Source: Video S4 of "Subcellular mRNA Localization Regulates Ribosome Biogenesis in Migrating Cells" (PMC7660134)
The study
The authors ask where messenger RNAs encoding ribosomal proteins are found inside migrating human cells, and what the 5′TOP motif, a pyrimidine stretch at the 5′ end of these mRNAs, contributes to this.

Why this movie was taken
It is one of the checks of an inducible live-cell mRNA reporter, before it is used on transwell filters. MDA-MB231 breast cancer cells stably carry rtTA, MCP-GFP and a β-globin reporter mRNA with MS2 repeats and a mutant (MUT) 5′TOP motif. Reporter expression was induced with doxycycline (2 μg/mL, 12 h). The single greyscale channel shows MCP-GFP, a fluorescent protein that binds the MS2 repeats. Single panel, spinning disk confocal, 100× magnification, 200-ms frames for 10 s. No clock or scale bar is printed.

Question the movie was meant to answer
How is the MCP-GFP signal distributed in the cell after doxycycline treatment, and does it change over these seconds?

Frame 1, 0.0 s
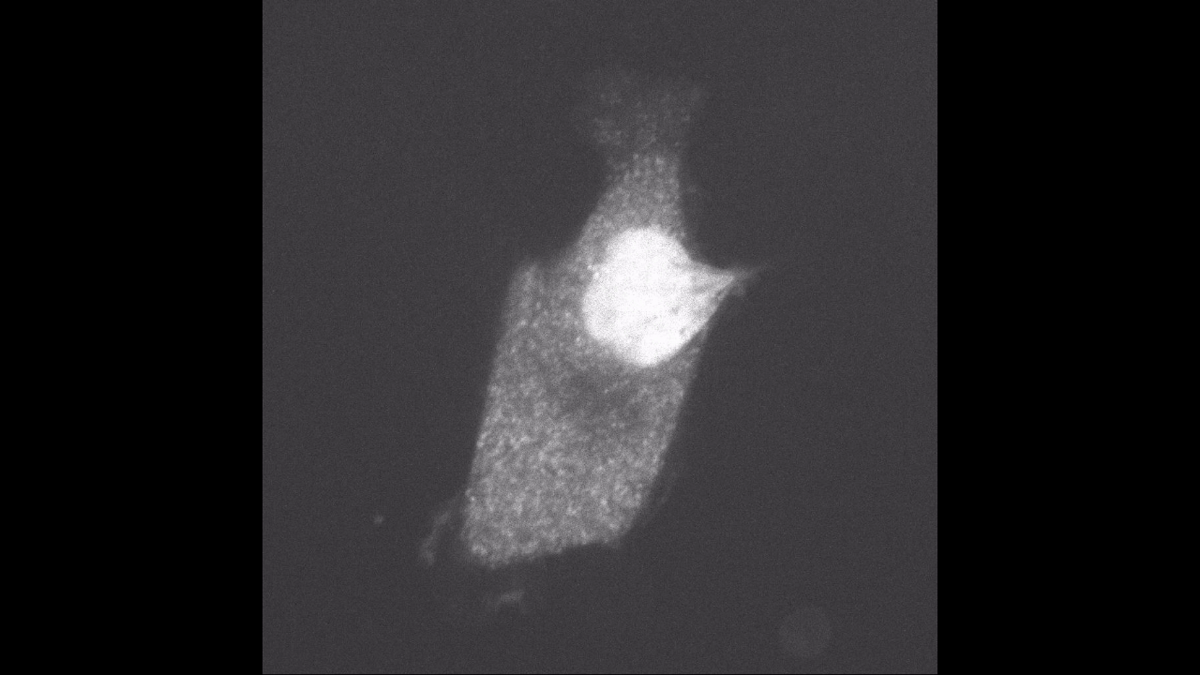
This MDA-MB231 cell is reporting where an engineered mRNA sits. Doxycycline-bound rtTA switches on the β-globin transcript, its MS2 hairpins recruit several MCP-GFP molecules, and each exported mRNA should then become a small bright particle above the pool of unbound protein. In a native ribosomal-protein mRNA, the 5′TOP pyrimidine stretch lets the cell tune translation through mTOR and LARP-family proteins; here it is mutated, so the transcript serves as a comparison lacking that signal. The test is whether the reporter is visible in the cytoplasm, and whether its particles move within seconds.

At the start, MCP-GFP is far more concentrated in the nucleus, which is nearly saturated, so any transcription sites there are hidden. This probably reflects unbound coat protein held by a nuclear localisation signal, as in many MCP constructs. The strong signal continues into a pointed extension beside the nucleus, possibly a deformed nuclear edge or thick cytoplasm.

The cytoplasm is finely granular out to the broad cell end, as expected if many reporter mRNPs have been exported, although free MCP-GFP and noise also contribute. A dimmer zone next to the nucleus may be crowded with organelles, and the narrow opposite extension is fainter, probably because it is thin or out of focus. One frame cannot show motion.

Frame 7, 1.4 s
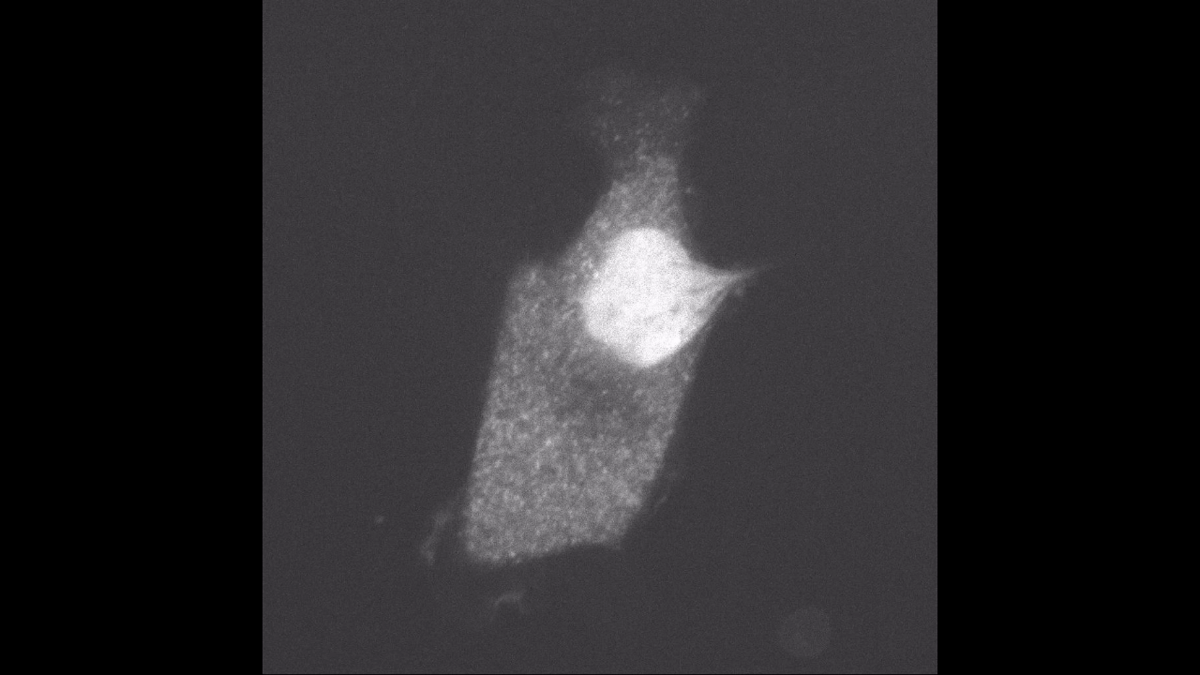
The cytoplasm is rearranging its reporter particles within fractions of a second while the cell itself holds still. Grains across the broad cell body keep part of their pattern for one frame and lose nearly all of it within about a second, with no shared direction, as expected for mRNPs jostling through crowded cytoplasm. Camera noise would share nothing between frames, so the short memory argues for real particles. Reporter mRNAs in other human cells diffuse at about 0.1 μm²/s [PMC6913125], roughly 0.3 μm in 200 ms, so neighbours this dense quickly lose their identity. Unbound MCP-GFP should move much faster and blur into an even haze. The thin extension, where that haze is weakest, shows separate specks: some change places, while a few stay near one spot, so not every particle there moves freely.

One bright spot on the nuclear edge away from the pointed extension holds its position in every frame from 0.0 to 1.4 s, whereas fainter particles beside it come and go. That fits an RNP anchored at the envelope, ER or cytoskeleton. Nuclear enrichment, the dim zone and the cell outline persist, so local movement produces no net redistribution.

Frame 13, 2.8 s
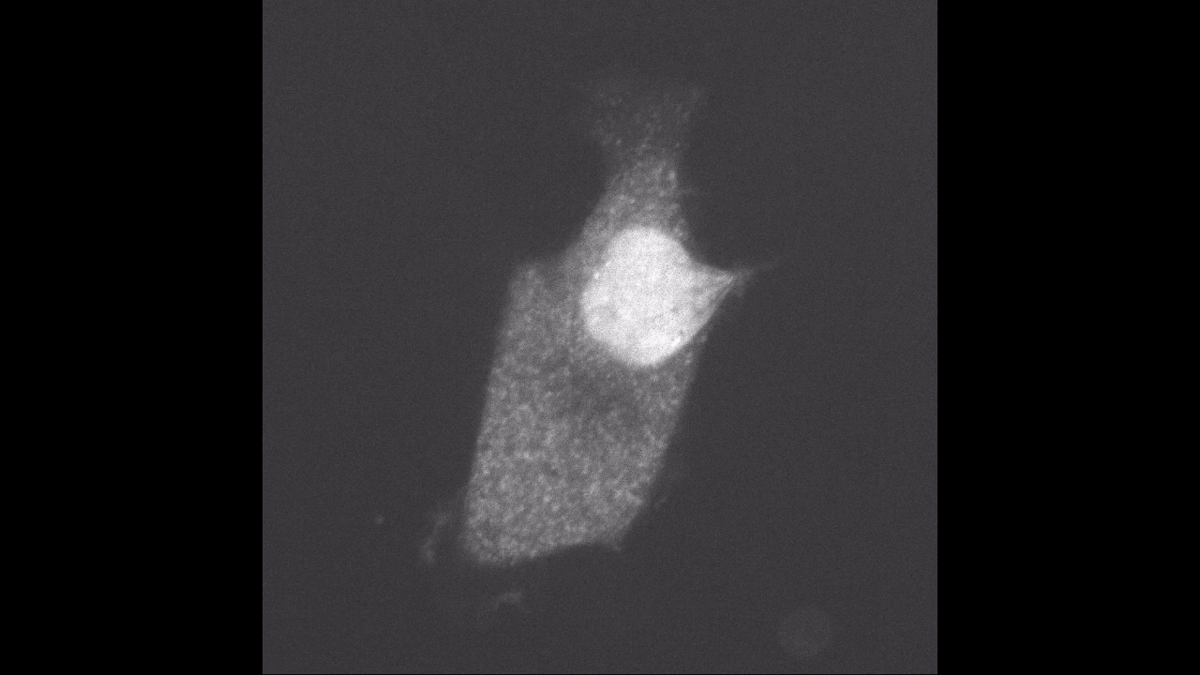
The cytoplasmic reporter keeps mixing locally without gathering anywhere. Across the broad cell body, grains reshuffle over a few frames with no shared direction, and the dim zone beside the nucleus stays put. Random movement of mRNPs through a crowded cytoplasm would explain this. The bright spot on the nuclear edge away from the pointed extension stays in exactly the same place in every frame. It is most simply one particle held by the nuclear envelope, ER or cytoskeleton, though particles exchanging at one site would look alike.

The nucleus is somewhat less bright by 2.8 s, and the cytoplasm dims by a similar few percent instead of gaining, so bleaching is likelier than MCP-GFP export. With less saturation, small bright spots stand out near the nuclear margin below the pointed extension. These could be transcription sites or mRNPs lying over the nucleus; one plane cannot separate them. Dark streaks running into the extension fit a wrinkled or stretched nuclear edge, but remain ambiguous.

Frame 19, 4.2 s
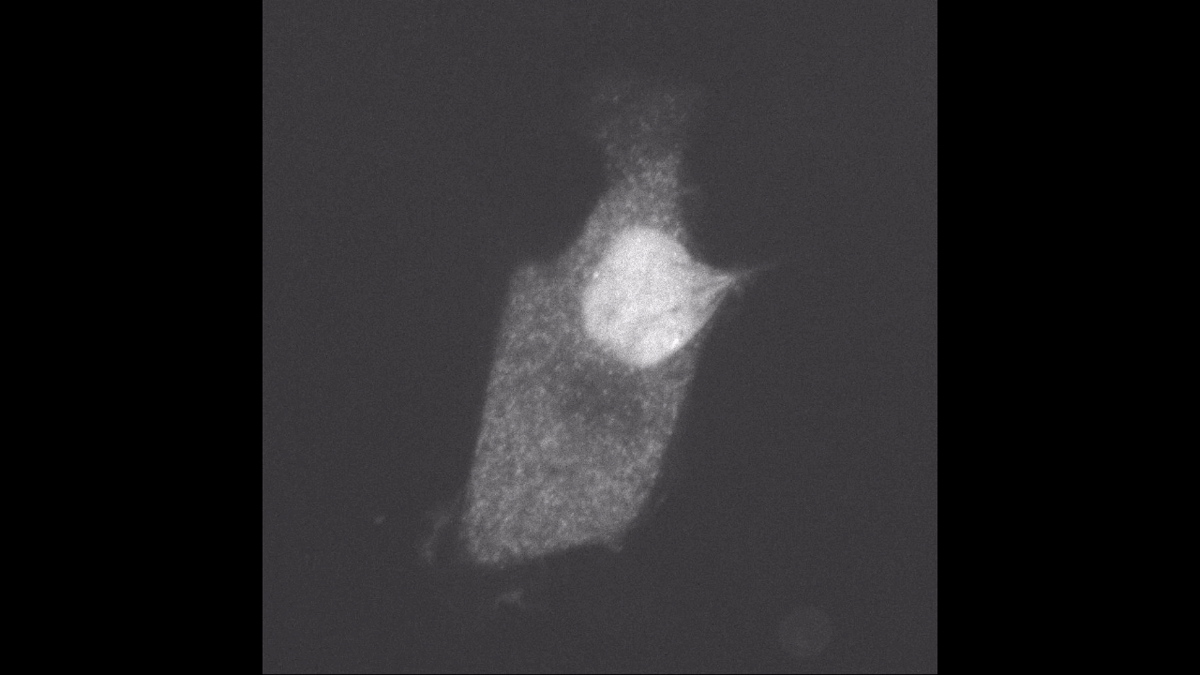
The nucleus is holding one cluster of MCP-GFP in place while most cytoplasmic mRNPs keep reshuffling. At the lower nuclear margin, on the side of the pointed extension, the bright focus stays within about its own width through the whole interval and stands out more clearly by 4.2 s. A free mRNP would probably wander away in that time, whereas nascent transcripts tethered to a slowly moving reporter locus would not. This favours an active transcription site, although an mRNP trapped at or over the nuclear edge is still possible. The clearer contrast need not mean new transcription, because the surrounding nuclear signal has dimmed and no longer hides it.

Nucleus and cytoplasm dim together by about a tenth, as do the small fluorescent wisps outside the cell, which supports bleaching over export of MCP-GFP. The spot on the opposite nuclear edge also persists, consistent with a tethered particle. In the thin extension, one speck stays near the same place from about 3.5 s while others change, so some RNPs there are probably confined. Elsewhere grains still change without a shared direction, and the nuclear enrichment and dim zone remain, so the reporter shows no net redistribution.

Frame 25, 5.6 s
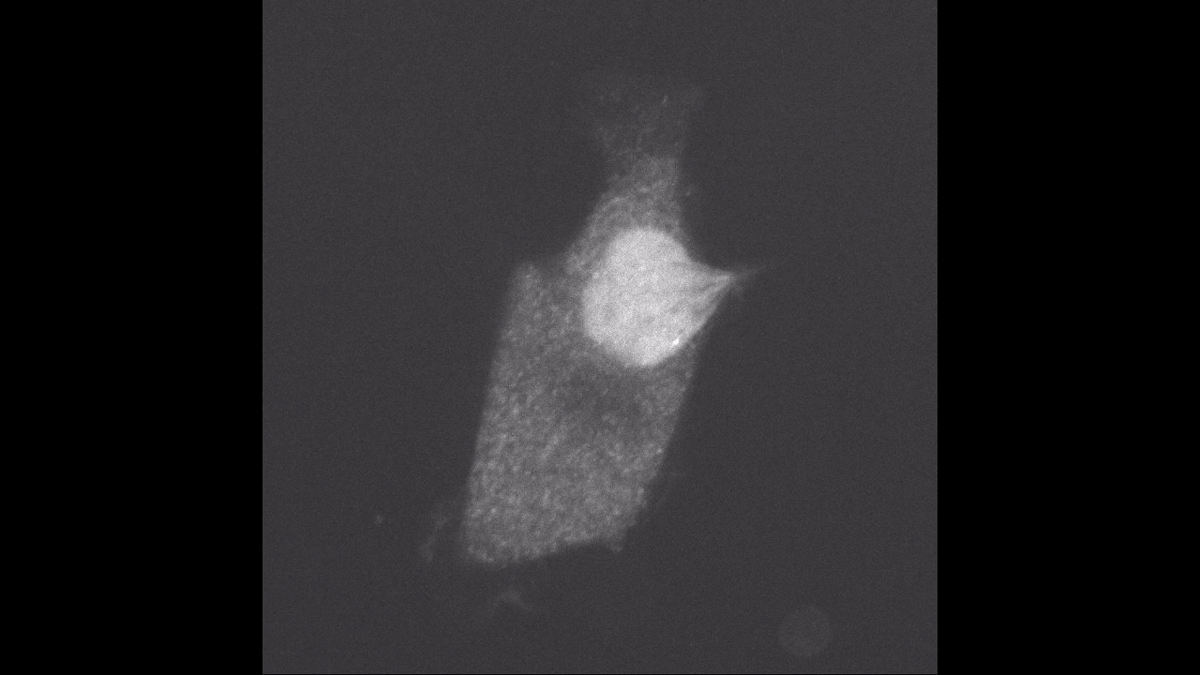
The two marked sites at the nuclear edge both keep their places, but their visibility changes differently. The focus at the lower nuclear margin stays put throughout and is compact and distinct at 5.6 s, as expected for nascent reporter RNAs tethered to their gene. Human genes are usually transcribed at a few kilobases per minute, so little RNA would be added in 1.4 s. Its sharper look more likely reflects a dimmer nucleus around it than a burst of transcription.

The spot on the opposite nuclear edge is clear until 4.9 s, drops to about half its contrast at 5.1 s and is weak but still in the same position at 5.6 s. It probably remains tethered and shifts slightly out of the optical section, or one of two particles at that site left. Passage through a nuclear pore takes other mRNPs about 0.2 s [PMC4276925], so several seconds at one point is not ordinary export.

The speck held in the thin extension is brightest at 4.7 to 4.9 s and then fades. Most cytoplasmic grains keep reshuffling without a common direction as the whole cell dims. The nuclear excess and dim zone persist, so the mutant reporter remains spread through the cytoplasm without net transport.

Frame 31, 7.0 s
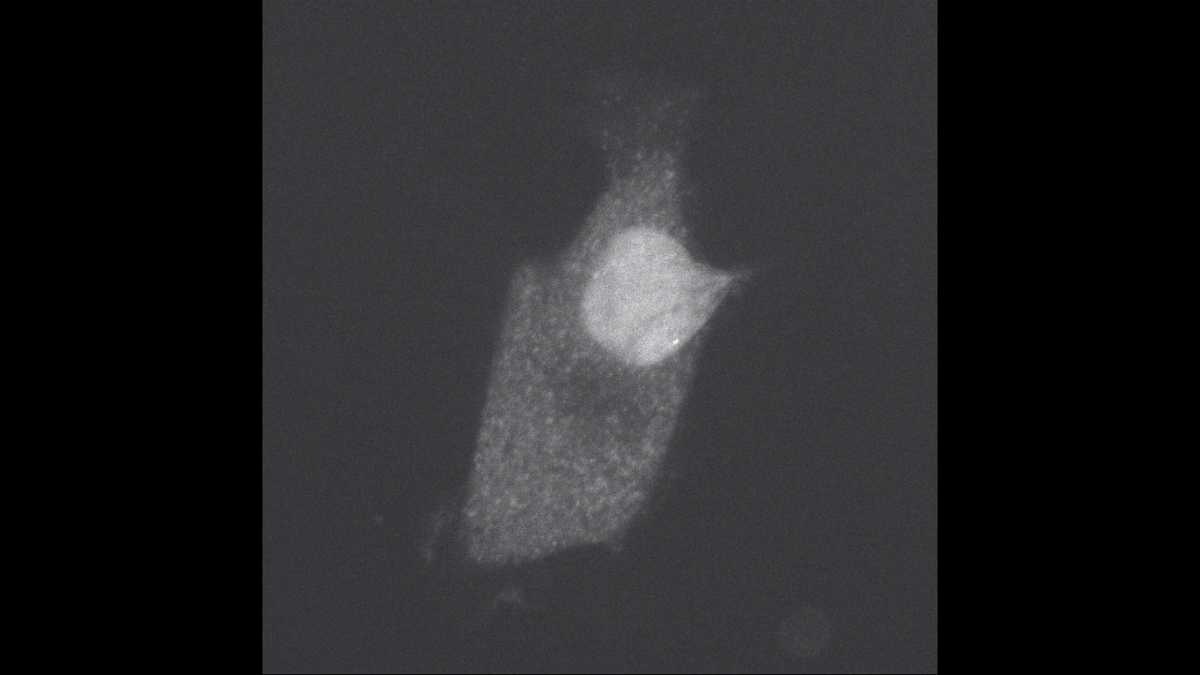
The nuclear focus remains anchored while most cytoplasmic mRNPs around it keep exchanging places. It holds its position at the lower nuclear margin through to 7.0 s, which further favours nascent reporter RNAs tethered at their gene, though an RNP trapped at the envelope would look the same. It looks smaller as the whole cell dims by about a tenth, but its centre is as bright as before, so a shrinking saturated core explains this more simply than transcripts being released.

The spot on the opposite nuclear edge regains full contrast at 5.8 s, weakens again by 6.0 s and stays in the same place through 7.0 s. Its flicker at a fixed position fits one tethered RNP moving slightly in depth, although exchange of particles at one binding site is not excluded.

In the thin extension, a bright speck stays close to one place from 5.6 to 7.0 s while fainter ones beside it come and go. The cytoplasm there seems to contain both confined and mobile RNPs. Slow mRNA elsewhere can be translating or held near adhesions [PMC4764586], but nothing here reports either. No directed stream or new accumulation appears, so the mutant reporter's overall distribution is unchanged.

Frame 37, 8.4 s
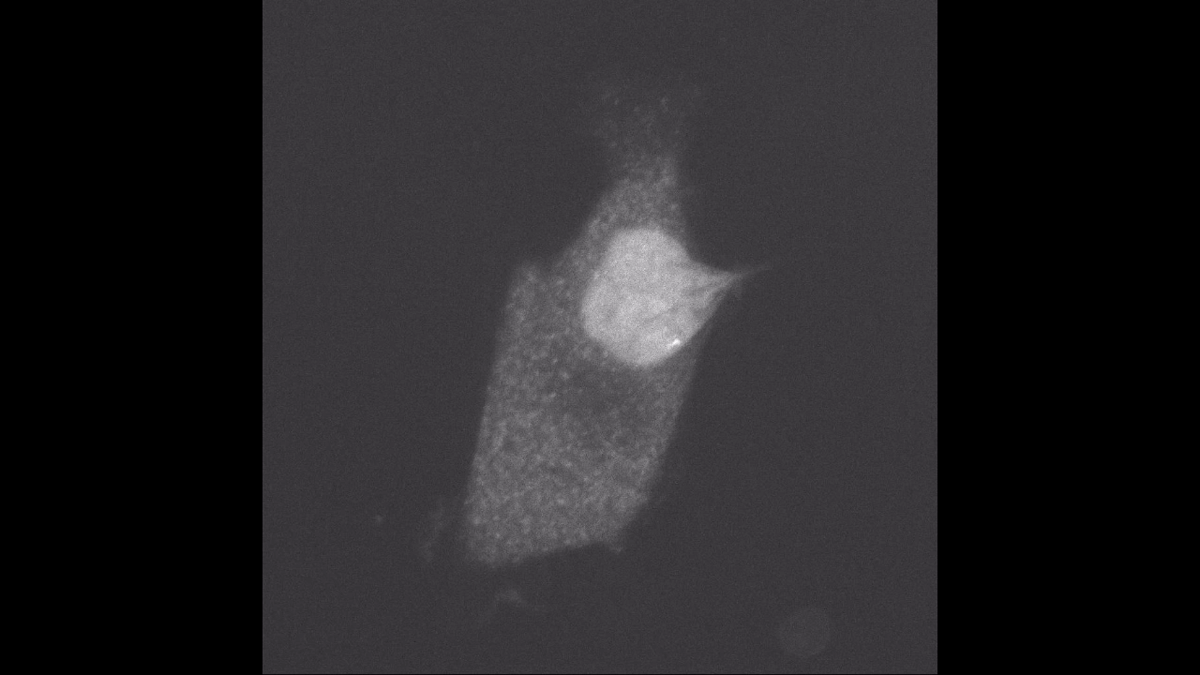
The nuclear focus keeps its place at the lower nuclear margin, but its outline changes briefly. It is compact through about 8.1 s, when it stands out most, then at 8.4 s a faint tail reaches from it along the nuclear edge, without a brighter centre. Transcription adds too little RNA in a fraction of a second to explain this. More likely, part of a cluster of tethered nascent RNAs turned or moved slightly into focus, or a second RNP came alongside it. One frame cannot decide. The core is close to the brightest level the movie can show, so small changes in its brightness cannot be trusted.

Around the nucleus, cytoplasmic mRNPs still reshuffle without a shared direction, and the dim zone stays put. The cell fades only slightly here, and the grains keep their contrast relative to the cytoplasm, so they are neither dispersing nor going out of focus. In the thin extension, the bright speck remains within a small area while weaker ones change. On the opposite nuclear edge the fixed spot is faint by 8.1 s but does not move. No region gains signal, so the mutant reporter remains dispersed without visible net transport.

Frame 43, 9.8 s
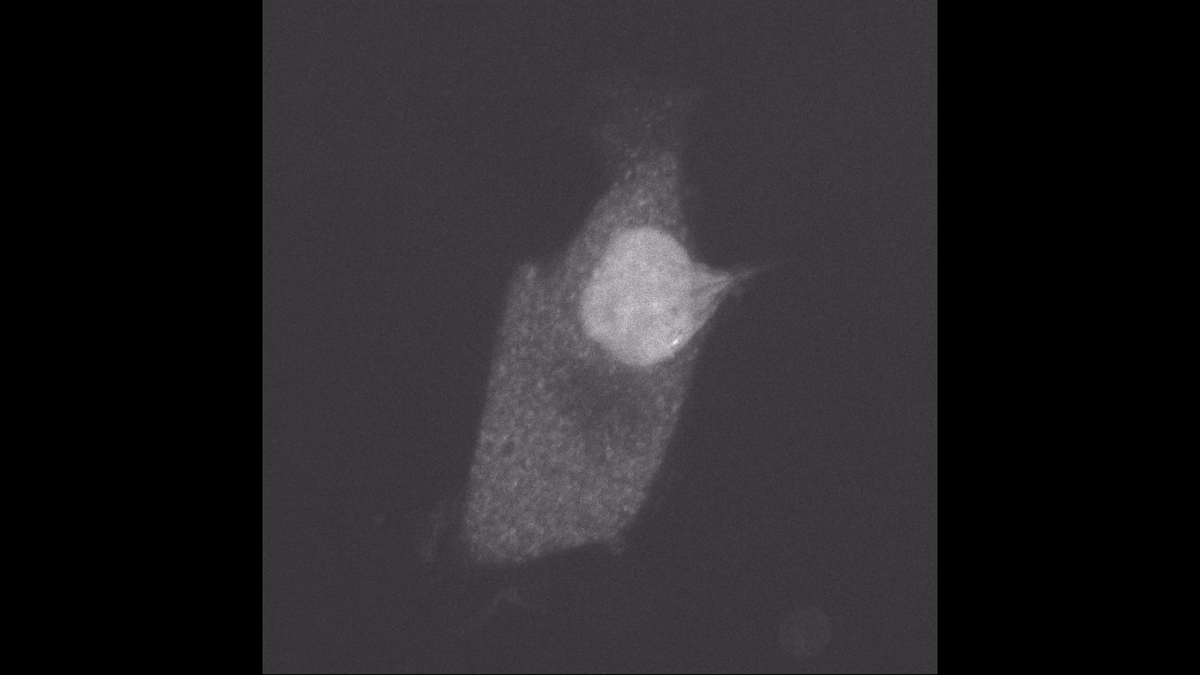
The nuclear focus loses its brief tail without leaving its place. It is already more compact at 8.6 s and stays at the lower nuclear margin, slightly elongated at times and weaker by 9.8 s. A second RNP passing alongside or a small turn of the cluster through focus fits this better than a transcription burst, because nascent RNAs would take much longer to build up and clear. Almost ten seconds in one place still favours a transcription site, though an RNP trapped at the envelope is not excluded. The spot on the opposite nuclear edge also stays where it was at the start, clearest at 8.8 and 9.5 s. Such a fixed site suggests one anchored RNP better than a series of mRNPs pausing there.

In the thin extension, the bright speck shifts about a fifteenth of the nuclear width toward the nucleus between 8.8 and 9.8 s. It had wandered the other way just before, so loose diffusion explains it as well as transport.

Most cytoplasmic grains keep changing places without a shared direction. Over this movie, MCP-GFP remains strongly nuclear with a dispersed granular cytoplasmic signal, consistent with exported mutant reporter mixing locally. Ten seconds is too short to exclude slow transport, and this cell alone cannot show what the 5′TOP motif contributes.

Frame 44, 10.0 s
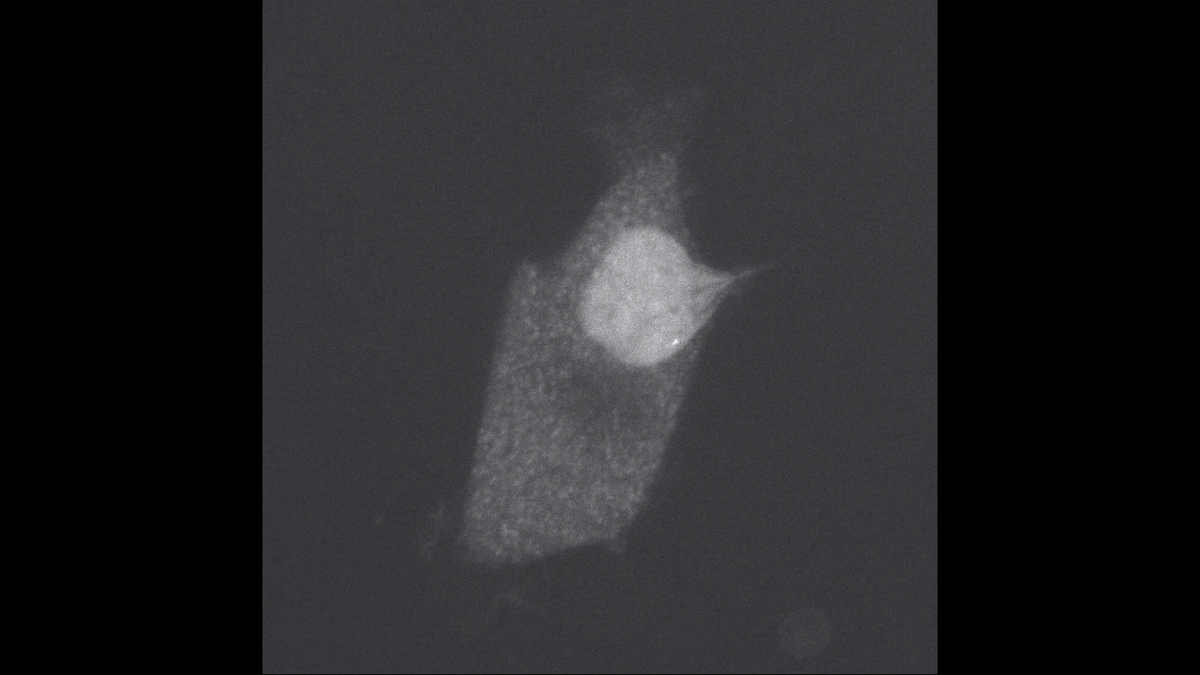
Nothing in the reporter's overall distribution changes over this last 200 ms; the cell only mixes its cytoplasmic mRNPs locally. Grains in the broad cell body reshuffle, and in the thin extension one speck stays visible, a little closer to the nucleus, while two others seen at 9.8 s are no longer distinct at 10.0 s. Single mRNPs diffusing out of a thin optical section could do this within one frame, though noise at this low signal could too.

The nuclear focus keeps its place at the lower nuclear margin, slightly elongated and at least as bright as before, so the weakening I noted at 9.8 s was probably flicker rather than transcripts being released. It still fits nascent reporter RNAs tethered to their gene, without proving it. The movie therefore ends with MCP-GFP concentrated in the nucleus and a granular signal spread through the cytoplasm, as expected for a reporter that is expressed and exported. In two companion movies of this validation set, probably of uninduced cells, MCP-GFP is also strongly nuclear but the cytoplasm is smooth. Free MCP-GFP can therefore explain the nuclear excess and the even haze, while the grains probably report induced mRNA.

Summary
In this MDA-MB231 cell, doxycycline-bound rtTA should drive a β-globin reporter whose MS2 repeats recruit MCP-GFP, so exported mRNPs appear as particles above unbound protein. Throughout the 10 s, MCP-GFP stays strongly nuclear, probably because unbound coat protein carries a nuclear localisation signal, while a granular signal fills the cytoplasm. From 0 to 10.0 s, cytoplasmic grains keep part of their pattern for one frame and lose nearly all of it within about a second, with no shared direction, consistent with mRNPs diffusing locally. A minority are held: a few specks in the thin extension stay near one place for one to several seconds.

Two sites at the nuclear edge stay put. The focus at the lower margin is discernible by 2.8 s, clear by 5.6 s, gains a brief faint tail at 8.4 s, and is compact again at 10.0 s. This fits nascent transcripts tethered to their gene. A fainter spot on the opposite edge holds one position from 0.0 s to the end, though its brightness flickers. From 2.8 s on, nucleus, cytoplasm, thin extension and wisps outside the cell each lose about a third or slightly more of their signal, and outlines and grains stay equally sharp, so bleaching is likelier than export. The cell keeps its shape and shows no net redistribution of the reporter.

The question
MCP-GFP is concentrated in the nucleus, with a weaker, granular signal spread through the broad cell body and into the thin extension. It shows no accumulation at either cell end. Over 10 s the grains rearrange and overall brightness falls by roughly half in the cytoplasm, but the broad pattern persists (compare 0.0, 5.6 and 10.0 s).

The movie answers the question partly. Distribution and short-term stability are clear. Two companion movies, probably of uninduced cells, show nuclear MCP-GFP but a smooth cytoplasm, which supports the grains as induced reporter mRNA. It does not prove that they are single mRNAs: in the cell body they are too dense to track. Nor can one cell show what mutating the 5′TOP motif changes, and the reporter version and doxycycline condition are inferred.

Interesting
1. The focus at the lower nuclear margin stays put, yet grows a faint tail at 8.4 s. It may be an active transcription site with another RNP passing, or an RNP trapped at the envelope. I favour transcription moderately. Bright nuclear bodies also occur in the grain-free companion cells, though they look several times larger, so nuclear concentration alone is not proof. DNA FISH for the reporter locus with intronic or MS2 RNA FISH, or loss of the focus after a transcription inhibitor, would test this.

2. A spot stays fixed at the opposite nuclear edge for the whole movie, with half its contrast lost at 5.1 s and restored at 5.8 s. One RNP may be anchored at the envelope or ER and bob in depth, or particles may exchange at one site; a second transcription site is also possible. Passage through a nuclear pore takes other mRNPs about 0.2 s [PMC4276925], so ordinary export is unlikely. The fixed position is certain, its cause is not. Faster imaging with a labelled nuclear pore or ER and sparser reporter expression would separate these.

3. In the thin extension some specks linger (one from about 3.5 to 4.9 s, another from about 5.6 s) while others come and go. Slow mRNPs may be translating or held at adhesions, as β-actin mRNA can be [PMC4764586], or simply caged by the cytoskeleton. My confidence that some are confined is moderate. Tracking before and after puromycin, with an adhesion marker, would tell.

4. A zone beside the nucleus stays dimmer throughout. Packed organelles such as the Golgi may exclude mRNPs and free MCP-GFP, or the cell may be thinner there. The zone is certain, its cause is not. Golgi and ER markers, a volume dye and z-stacks would tell.

